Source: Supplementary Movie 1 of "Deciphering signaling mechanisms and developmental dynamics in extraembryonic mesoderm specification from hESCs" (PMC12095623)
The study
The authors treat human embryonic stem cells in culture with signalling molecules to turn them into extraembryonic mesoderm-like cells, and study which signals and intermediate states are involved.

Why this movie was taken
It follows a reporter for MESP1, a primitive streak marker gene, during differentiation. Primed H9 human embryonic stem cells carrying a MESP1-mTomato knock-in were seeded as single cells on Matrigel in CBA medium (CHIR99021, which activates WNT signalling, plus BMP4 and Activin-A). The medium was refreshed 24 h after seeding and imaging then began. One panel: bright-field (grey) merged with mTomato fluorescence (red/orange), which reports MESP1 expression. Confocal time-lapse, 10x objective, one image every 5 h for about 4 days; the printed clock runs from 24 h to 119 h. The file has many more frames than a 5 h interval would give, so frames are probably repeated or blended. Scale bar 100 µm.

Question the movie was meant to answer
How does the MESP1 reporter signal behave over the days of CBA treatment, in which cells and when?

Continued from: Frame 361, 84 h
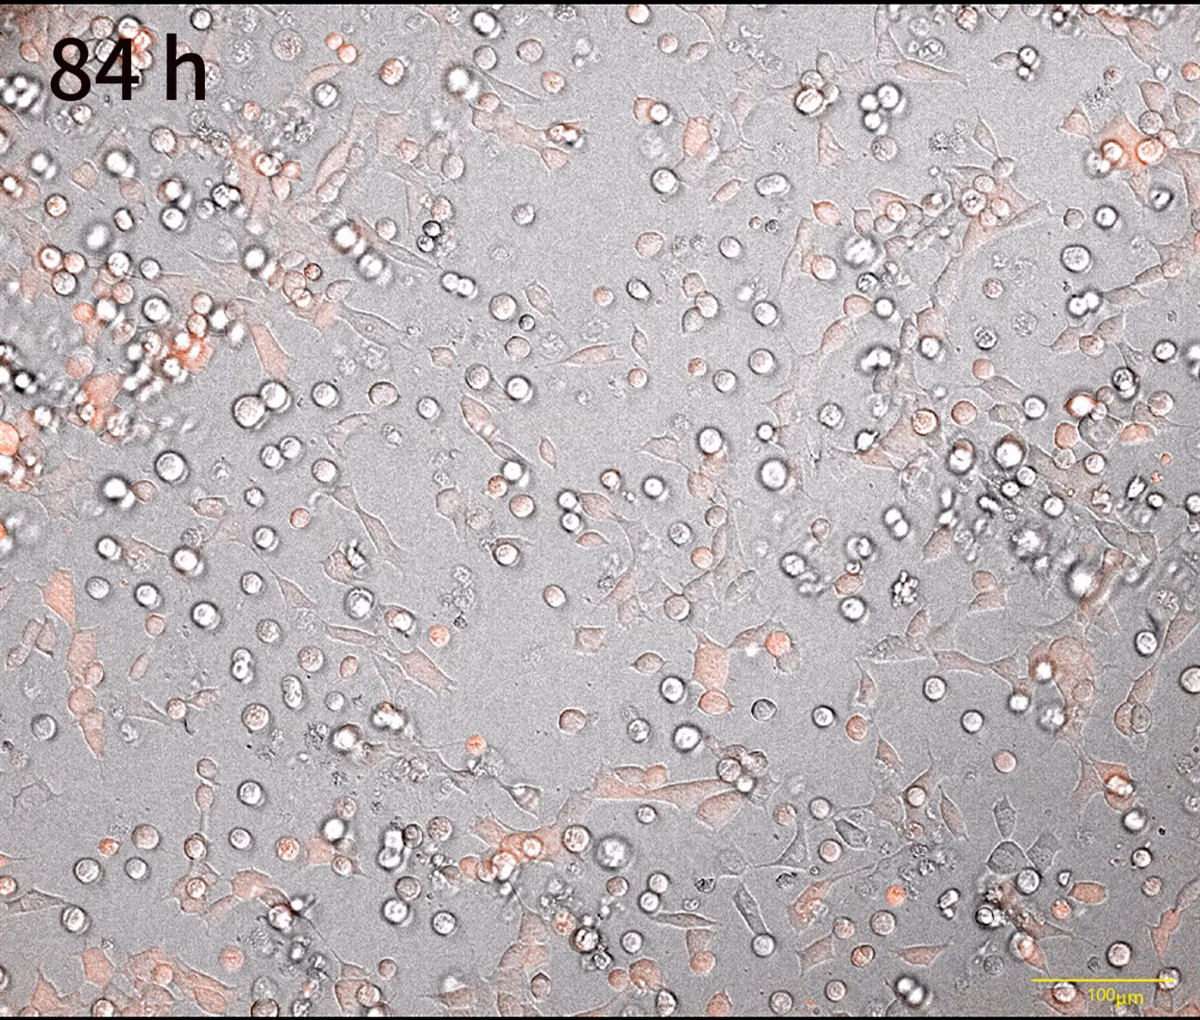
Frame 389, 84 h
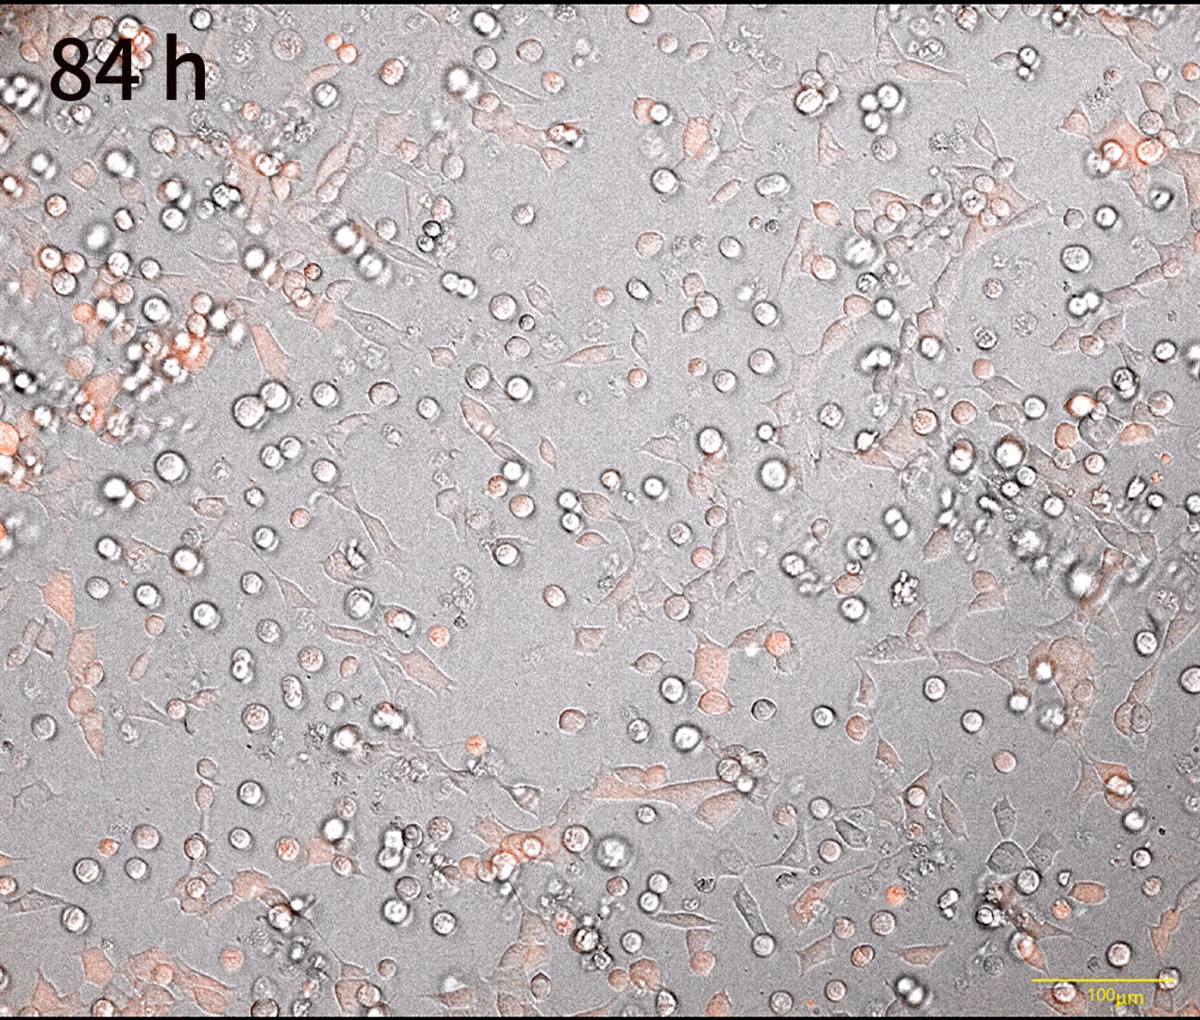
The cells have not advanced: attached cells, rounded cells and heaps all keep their positions, outlines and mTomato levels, so this is still the 84 h sample and says nothing new about whether MESP1 is still declining or the heaps are growing.

The held sample does bear on who is dying and who is merely rounding. One cell broken into a berry-like cluster, probably apoptotic, has no visible mTomato, while small labelled fragments lie near the debris-rich heap. Death therefore does not seem confined to cells with persisting reporter, although a dying cell could also have lost its mTomato. Among single round cells, roughly four in ten carry mTomato, and those with bright, refractile rims are labelled about as often as those with softer rims; the refractile ones look pale mainly because their bright-field glare masks the signal. Rounding therefore takes in former MESP1 expressers and weak or unlabelled cells alike, and rim brightness is no guide to a cell's MESP1 history.

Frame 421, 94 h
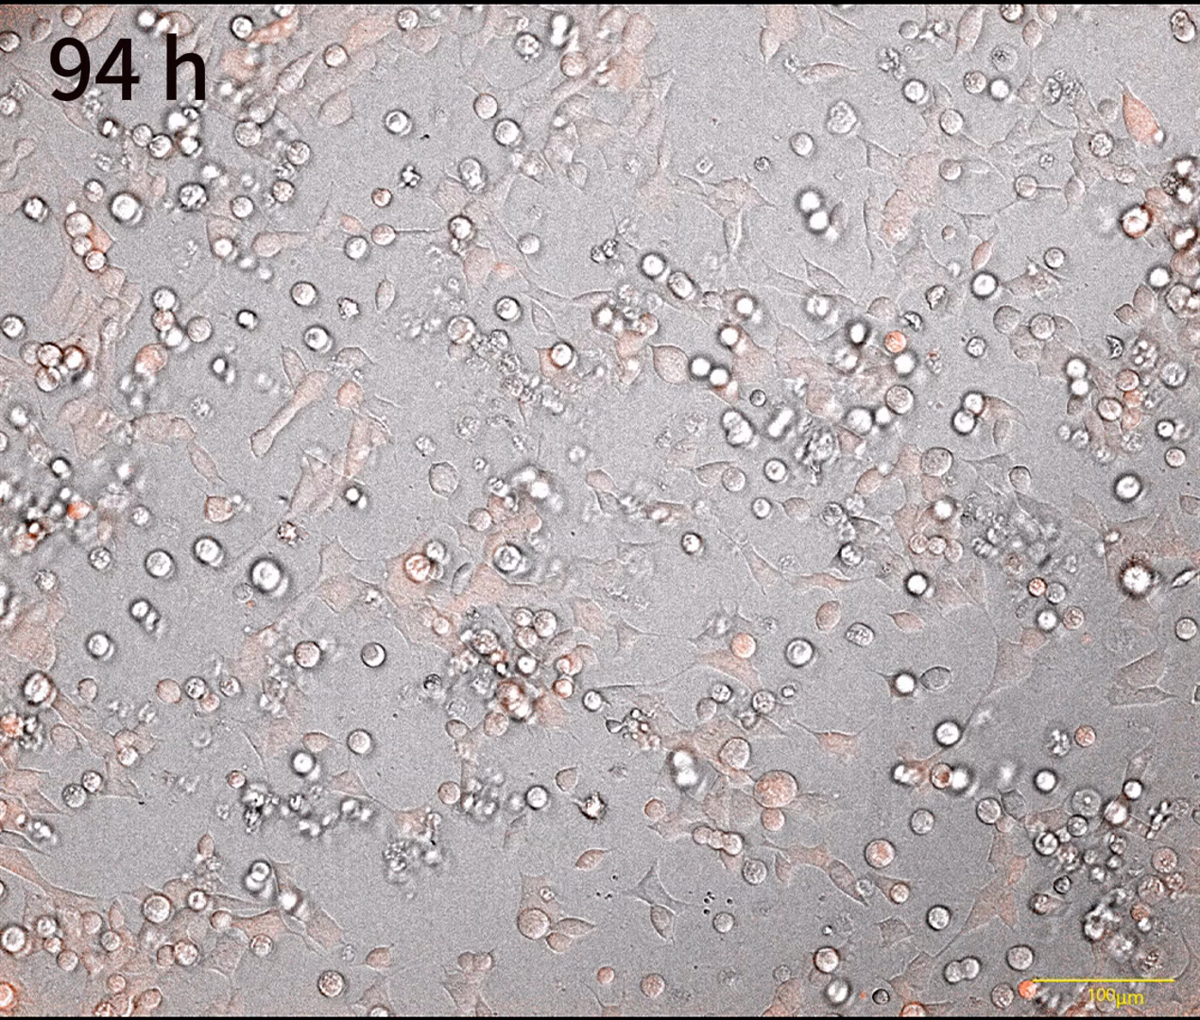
MESP1-mTomato is fading in most cells while remaining detectable, as expected if the streak-like state has largely ended and reporter is being diluted and degraded faster than it is made. The typical labelled cell is down to a little under half its 54 h level at 89 h and about 40% at 94 h, yet the number with detectable signal has barely changed, so the fade is a gradual loss across many cells rather than a switch-off in some. At 89 h several spread cells and small chains still carried moderate signal; by 94 h most look pale in the merged view, with only occasional well-labelled spindles or round cells. Many attached cells are also broad, thin-edged and hard to see, lying in loosely linked sheets, so flattening probably contributes. Whether they have become extraembryonic mesoderm-like cannot be read from this reporter.

The large labelled heap of 84 h is less intense at 89 h, and only a smaller, mostly pale heap lies in that region at 94 h. This supports treating its brightness as stacking and leftover reporter rather than renewed MESP1 expression, although cells still cannot be matched. Pale round cells remain abundant, and granular clumps look more widespread, probably because detached cells keep dying and breaking up.

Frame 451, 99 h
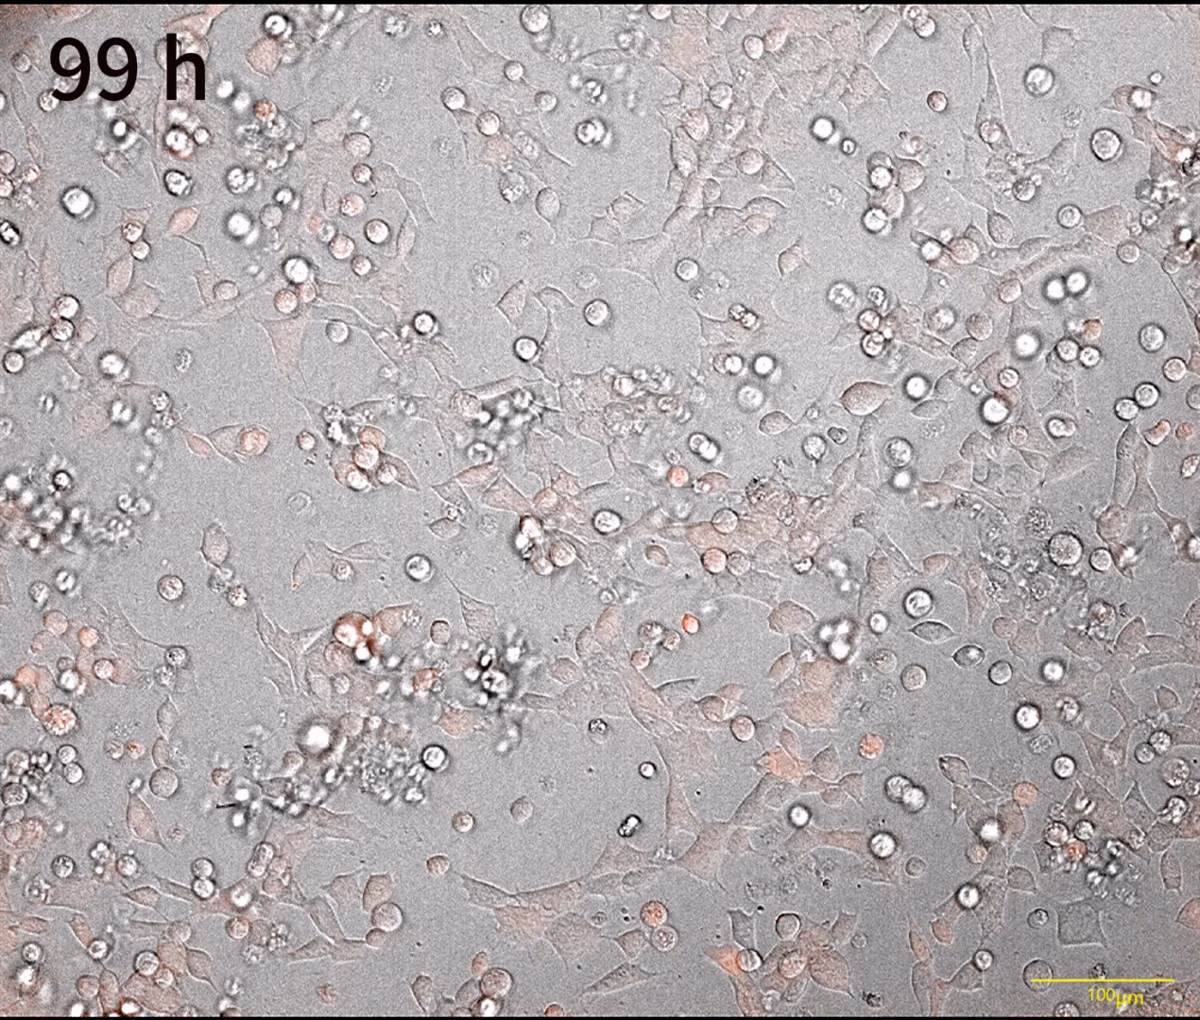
The attached population is holding on and knitting together, while its MESP1-mTomato goes on slipping. Faint signal persists in many spread cells, and one central patch and a few compact cells are still moderately labelled, but the typical labelled cell is about a tenth dimmer than at 94 h and roughly a third of its 54 h level, with fewer moderately labelled cells. Slow loss of a stable reporter by turnover and division would produce this; low continuing MESP1 transcription or a few late responders could slow it, and the images cannot separate these.

Attached cells now more often join into long, branching strands and thin sheets, with broad cells meeting end to end around bare substrate. Migration and cell–cell adhesion would produce this, as in mesenchyme, but cells cannot be matched to 94 h, so a field shift may have brought a different area into view. Round, refractile cells remain numerous, perhaps slightly fewer, and several heaps are mostly pale, granular debris, which fits detached cells continuing to die and clump.

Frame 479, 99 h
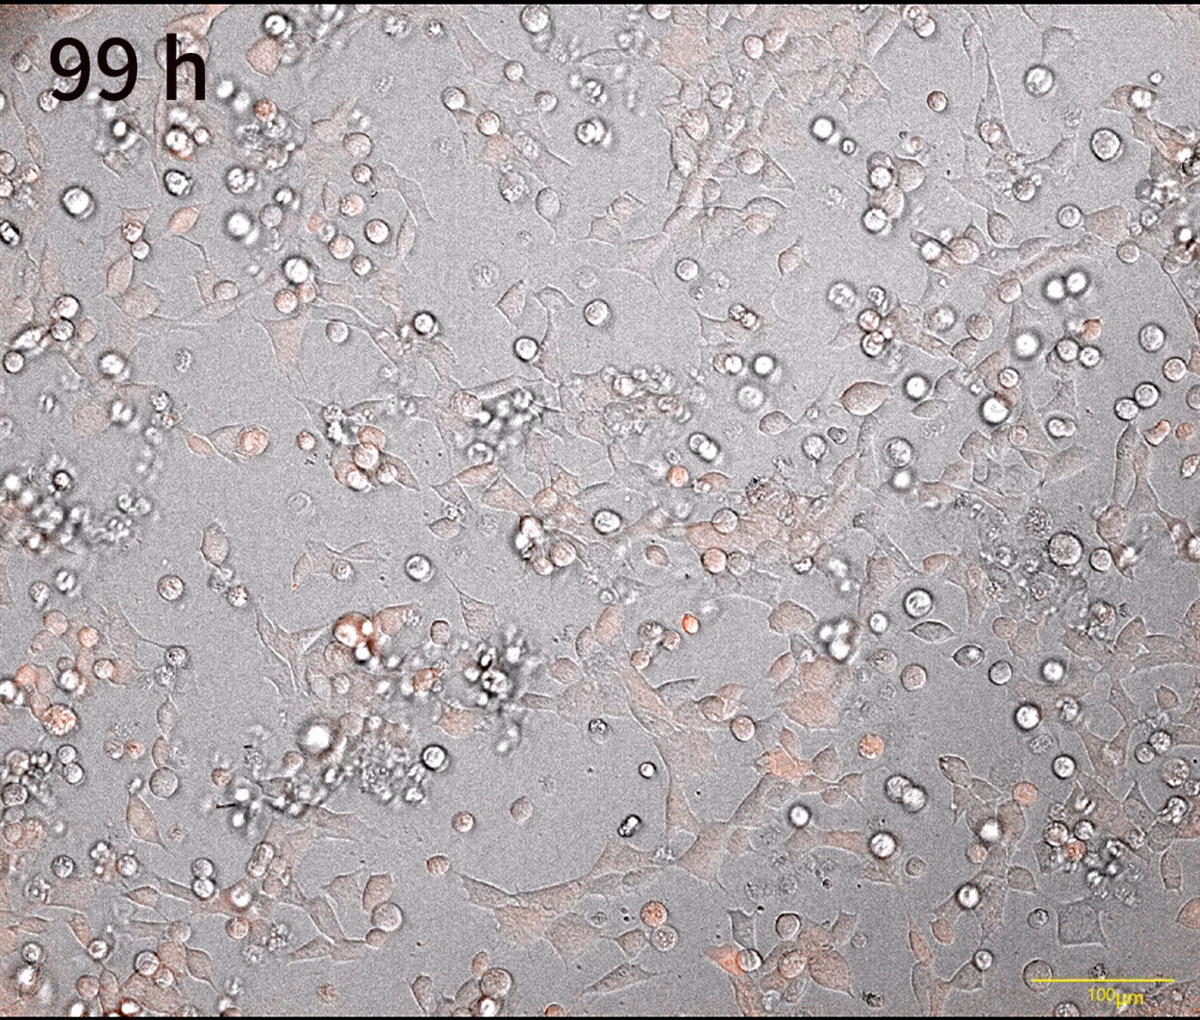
The cells have not advanced: attached cells, refractile round cells and debris heaps all keep their positions, outlines and mTomato levels, so this is still the 99 h sample and cannot show whether the residual reporter is stable or still falling.

The held sample does show that residual reporter is not confined to the healthy, attached population. Faint mTomato runs through spread cells in the branching strands, but some of the stronger signal sits in compact round cells, including a few with a stippled or beaded surface that are probably dying. Condensation would concentrate old reporter there, so these cells are poor evidence for continuing MESP1 transcription. The moderately labelled, spread cells of the central patch are better candidates for late or prolonged expression, though overlap may add to their signal. A few nearly dark, lens-shaped cells sit close by, so uneven reporter levels persist even among the attached survivors.

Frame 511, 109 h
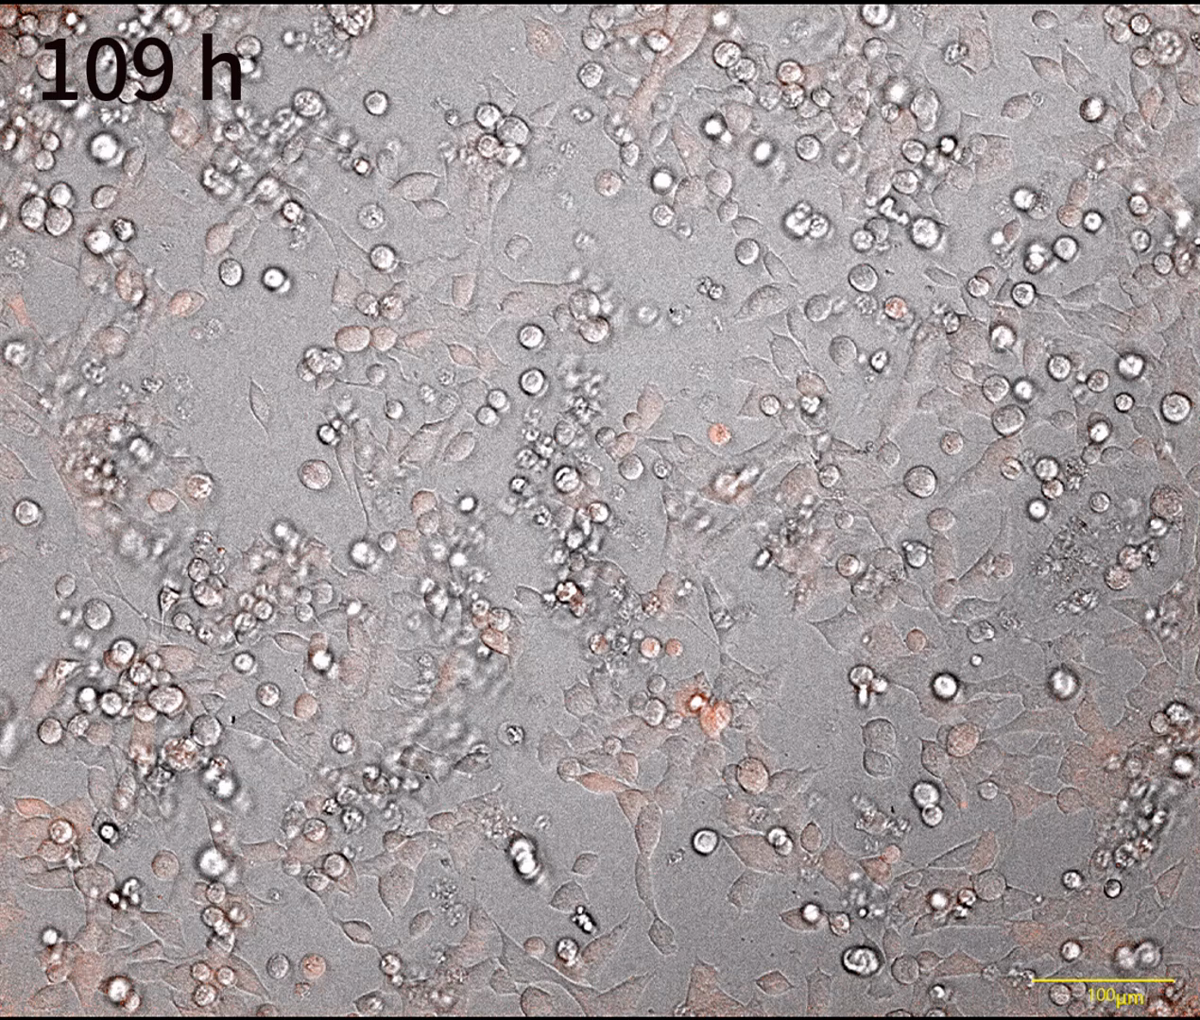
Detachment and death are outpacing any clearing of lost cells, while the attached population persists underneath. Round cells, mostly pale, and granular clumps are more abundant at 104 and 109 h than at 99 h, so the slight drop I suggested at 99 h was probably local variation. By 109 h many clumps form long, beaded trails, partly blurred above the attached layer, as expected if loosened and fragmenting cells stick together. Floating material may also have drifted in, and division could supply some round cells.

MESP1-mTomato keeps falling: by 109 h fewer than half as many cells are moderately labelled as at 99 h. Most attached cells are faint or nearly dark; a spread, star-shaped patch at 104 h and one compact clump at 109 h are stronger. The two lie within about a cell's width of each other, so the clump may be the same cells drawn together, although it cannot be proved across the gap. The patch could be late or prolonged expression, whereas condensation or overlap could explain the clump. Neither suggests a second wave. Surviving spindle and broad cells still meet in thin sheets, especially where debris is sparse, so losing the reporter does not require losing adhesion.

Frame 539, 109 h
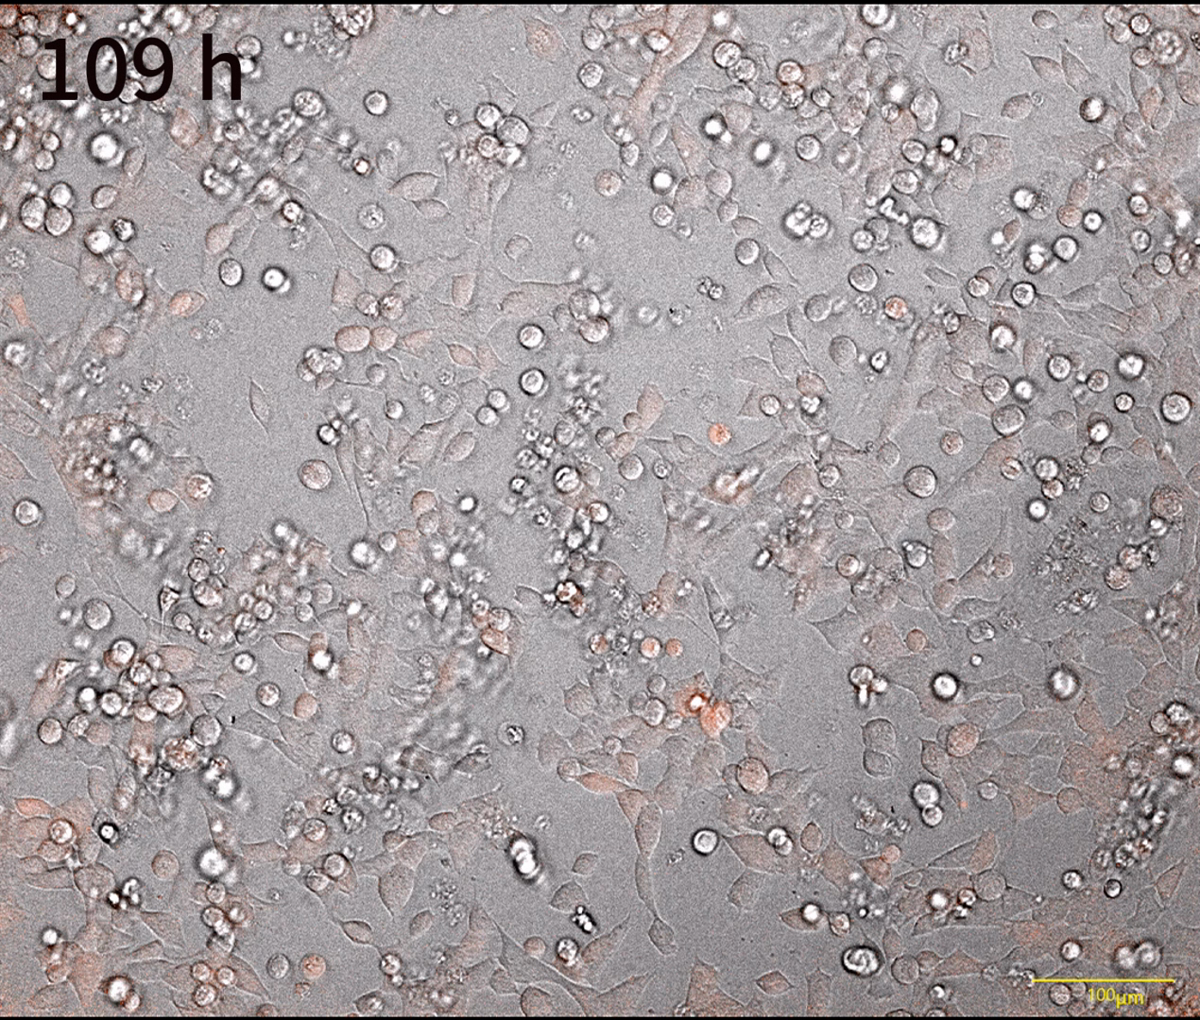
The cells have not advanced: attached cells, round cells and beaded trails all keep their positions, outlines and mTomato levels, so this is still the 109 h sample. It cannot show whether death is accelerating or whether the residual reporter is still falling.

The held sample does show how the survivors are organised. Beside one debris trail, flat, angular cells meet edge to edge or through short processes around small patches of bare substrate, forming an open network rather than a closed epithelial sheet. This fits mesenchyme-like cells with limited adhesion, although cell loss could also leave such gaps. Within the network, faintly labelled and nearly dark cells touch, so contact has not evened out their reporter levels; different times of leaving the MESP1 state, or differences in cell thickness, could explain this. Nearby, two pale, flattened cells lie pressed together, possibly recent sisters, which would mean some survivors still divide, but a still image cannot confirm it.

